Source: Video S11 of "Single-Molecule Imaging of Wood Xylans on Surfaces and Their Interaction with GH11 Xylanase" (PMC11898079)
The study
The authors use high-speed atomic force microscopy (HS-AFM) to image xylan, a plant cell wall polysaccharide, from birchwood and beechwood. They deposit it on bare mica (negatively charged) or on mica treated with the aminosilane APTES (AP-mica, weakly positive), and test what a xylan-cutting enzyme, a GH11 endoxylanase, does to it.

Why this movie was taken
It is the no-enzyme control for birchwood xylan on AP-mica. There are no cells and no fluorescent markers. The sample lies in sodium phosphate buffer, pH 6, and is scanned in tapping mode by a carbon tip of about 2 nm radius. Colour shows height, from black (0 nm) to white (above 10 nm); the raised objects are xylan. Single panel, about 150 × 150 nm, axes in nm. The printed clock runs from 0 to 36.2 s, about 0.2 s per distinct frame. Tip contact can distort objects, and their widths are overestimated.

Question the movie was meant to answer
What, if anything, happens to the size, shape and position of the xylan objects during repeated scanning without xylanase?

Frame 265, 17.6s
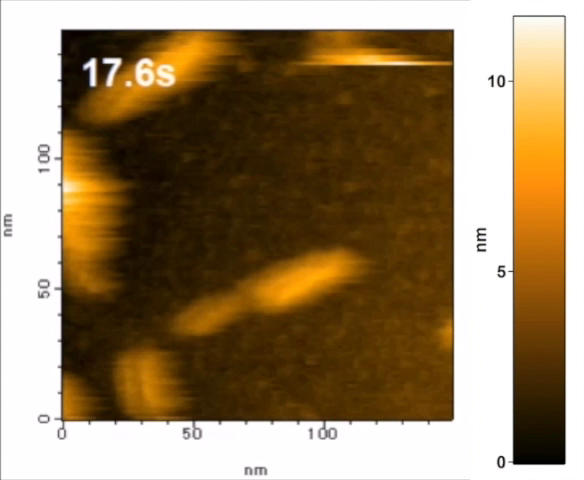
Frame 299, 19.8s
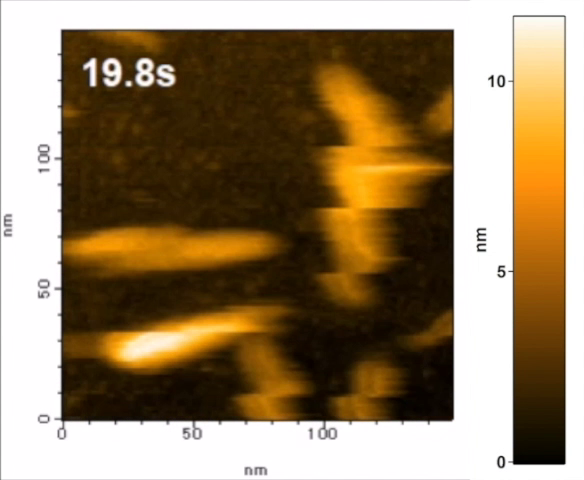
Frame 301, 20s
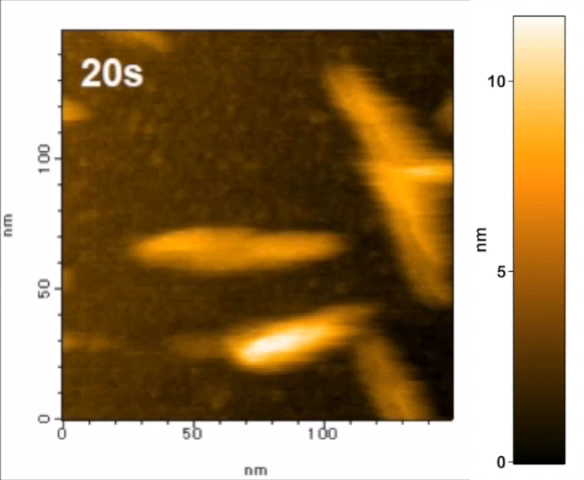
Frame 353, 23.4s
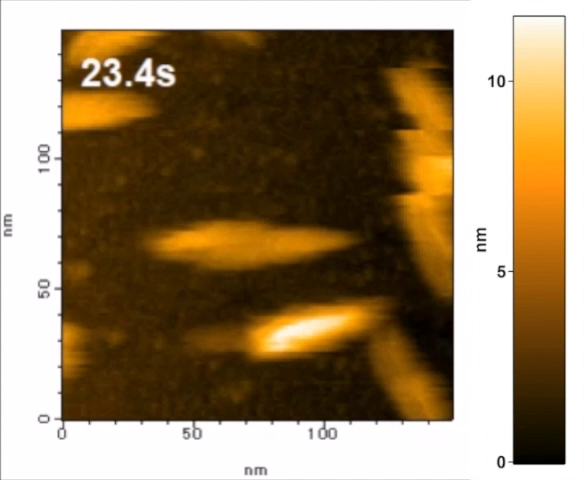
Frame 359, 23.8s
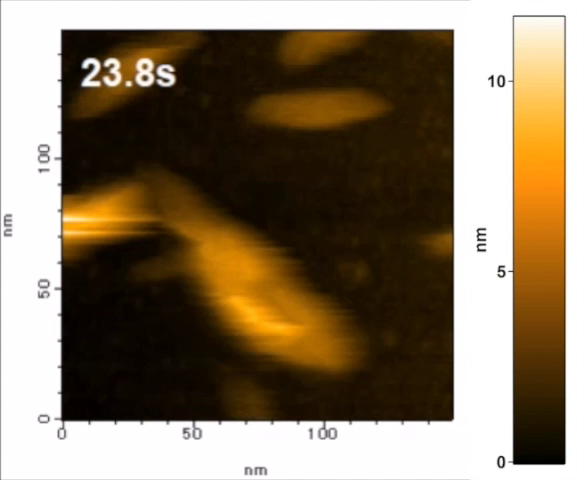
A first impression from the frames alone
A high patch on one xylan spindle drops between scans without enzyme and does not recover. Seen in frames: a patch near 10 nm bulges from the spindle's flank through 19.2 s. At 19.4 s it is more than 1 nm lower and the bulge has drawn in by about 5 to 9 nm. A narrow streak remains at the level where the patch's flat upper edge had been, and it travels with the body until 23.4 s. The spindle's ends and the neighbouring bundles hardly change in that scan, unlike the shared height swings elsewhere. Inference: a loosely held upper bundle was pressed down or swept aside, leaving a tethered remnant. This enzyme-free loss of stacked xylan could be mistaken for digestion. It is a single event, and a local switch in tip tracking remains possible.

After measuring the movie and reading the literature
Xylan pile changes shape without enzyme
In a movie with no enzyme, the core of one raised lump on one xylan bundle dropped by about 2.5 nm between two scans 0.2 s apart and a ridge rose beside it, which looks more like a loose piece being pushed aside than like xylan being lost, although what pushed it was not tested.

What caused this event is untested: the files hold no retrace, amplitude error or change of force. What follows rests on one body in one movie, with a related case in one other.

Xylan on aminosilane-treated mica lies in spindle-shaped bundles, some piled on others. One thick spindle here carries a raised patch. Between the scans at 19.2 and 19.4 s its mean height falls from 5.75 to 3.97 nm above background and the flank draws in by about 6-9 nm, while the spindle's ends and four neighbours change by 0.2 nm or less. Bare mica on the same scan lines does not change. Of 116 scan steps that could be judged, this is the largest persistent local drop and the only one above 300 nm3. It is real.

The first reader called it a loss. That is not supported. In the next scan a ridge stands at the patch's upper edge, and the apparent volume of the spindle's middle returns to 99% of the scan before the drop (6518, 5739, 6448 nm3), or 95% of the earliest scan measured. Ridge volume can be inflated by a tip dragging a loose piece, so this favours relocation without proving it. The lowered core and the ridge then persist across a window move, as far as the image edge lets them be seen, for about 4 s. That weakens a tracking fault.

Several facts fit a push by the tip. The image is built from bottom to top, most of the gain is on the upper side, and the flank was streaky from 17 s. Some facts fit less well: a small gain appears below the patch, and the upper edge had begun to rise one scan earlier.

In the beechwood control, a curved body falls by 40% in two scans while its neighbour falls 12%, and 8 of 357 steps pass 300 nm3, mostly at one or a few loose bodies near the image edge.

The paper raises tip distortion but calls both controls stable. A supplementary figure appears to show both bodies before they changed; Figures 1, 3 and 4 do not show the changes. An earlier xylan film study already warns that tip distortion can be confused with degradation without enzyme. What is left is a measured case of that known hazard on one discrete bundle. It suggests that a control volume trace should come from comparable bodies at the same force.

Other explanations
1. Net loss of stacked xylan into solution, as the first reader put it: about 10%. For: patch core stays about 2 nm lower; ridge volume may be inflated. Against: the apparent volume returns.
2. Tip-tracking fault limited to this flank: about 10%. For: line-parallel ridge, flat patch edge, no retrace. Against: bare mica on the same lines is unchanged, and the lowered core and the ridge persist in scans 301-349 across a window move of about 65 nm. No second bundle lies on those lines to test it harder.
3. Spontaneous rearrangement without the tip: part of the 75% for displacement, perhaps 10 points of it. Not excluded.
4. Display scaling, splice or drift: below 2%; ends, background and neighbours are steady.
5. Stray digestion: below 2%; inference only, from the stated absence of enzyme and the return of volume.

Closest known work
Nearest: PMC11170953 (opened, keyword passages). HS-AFM of xylan/lignin films with a GH11 xylanase in the same buffer. States that xylan is easily distorted by the oscillating tip, seen as streaks, and that this 'could be confused with degradation even when no xylanase was present'. Same: material, method, the exact caution. Differs: spin-coated films on cellulose. Left as new: a measured single-scan relocation on one discrete bundle on AP-mica, in a control the source paper calls stable.
PMC7496922 (opened, keyword passages): HS-AFM tip breaks streptavidin-biotin binding under gentle scanning, depending on line rate and set-point. Same: tip-driven detachment. Differs: protein-ligand system.
PMC11898079 (source, opened).

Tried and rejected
- Template on the lower spindle for later scans: correlation fell to 0.45; replaced by an upper-flank template, 0.98-0.99.
- Six-scan persistence count: top S11 hits sit on the clock overlay and it cannot see this event; replaced by the masked four-scan count.
- S12 slow-scan direction: script error, no result.
- S12 height scale is approximate, no tick detected; S12 ratios are safer than its nm3.
- My first draft said neighbours on the same scan lines were steady. None lies there; replaced by bare mica and the left flank. It also used the 1515 nm3 S12 value, now withdrawn.

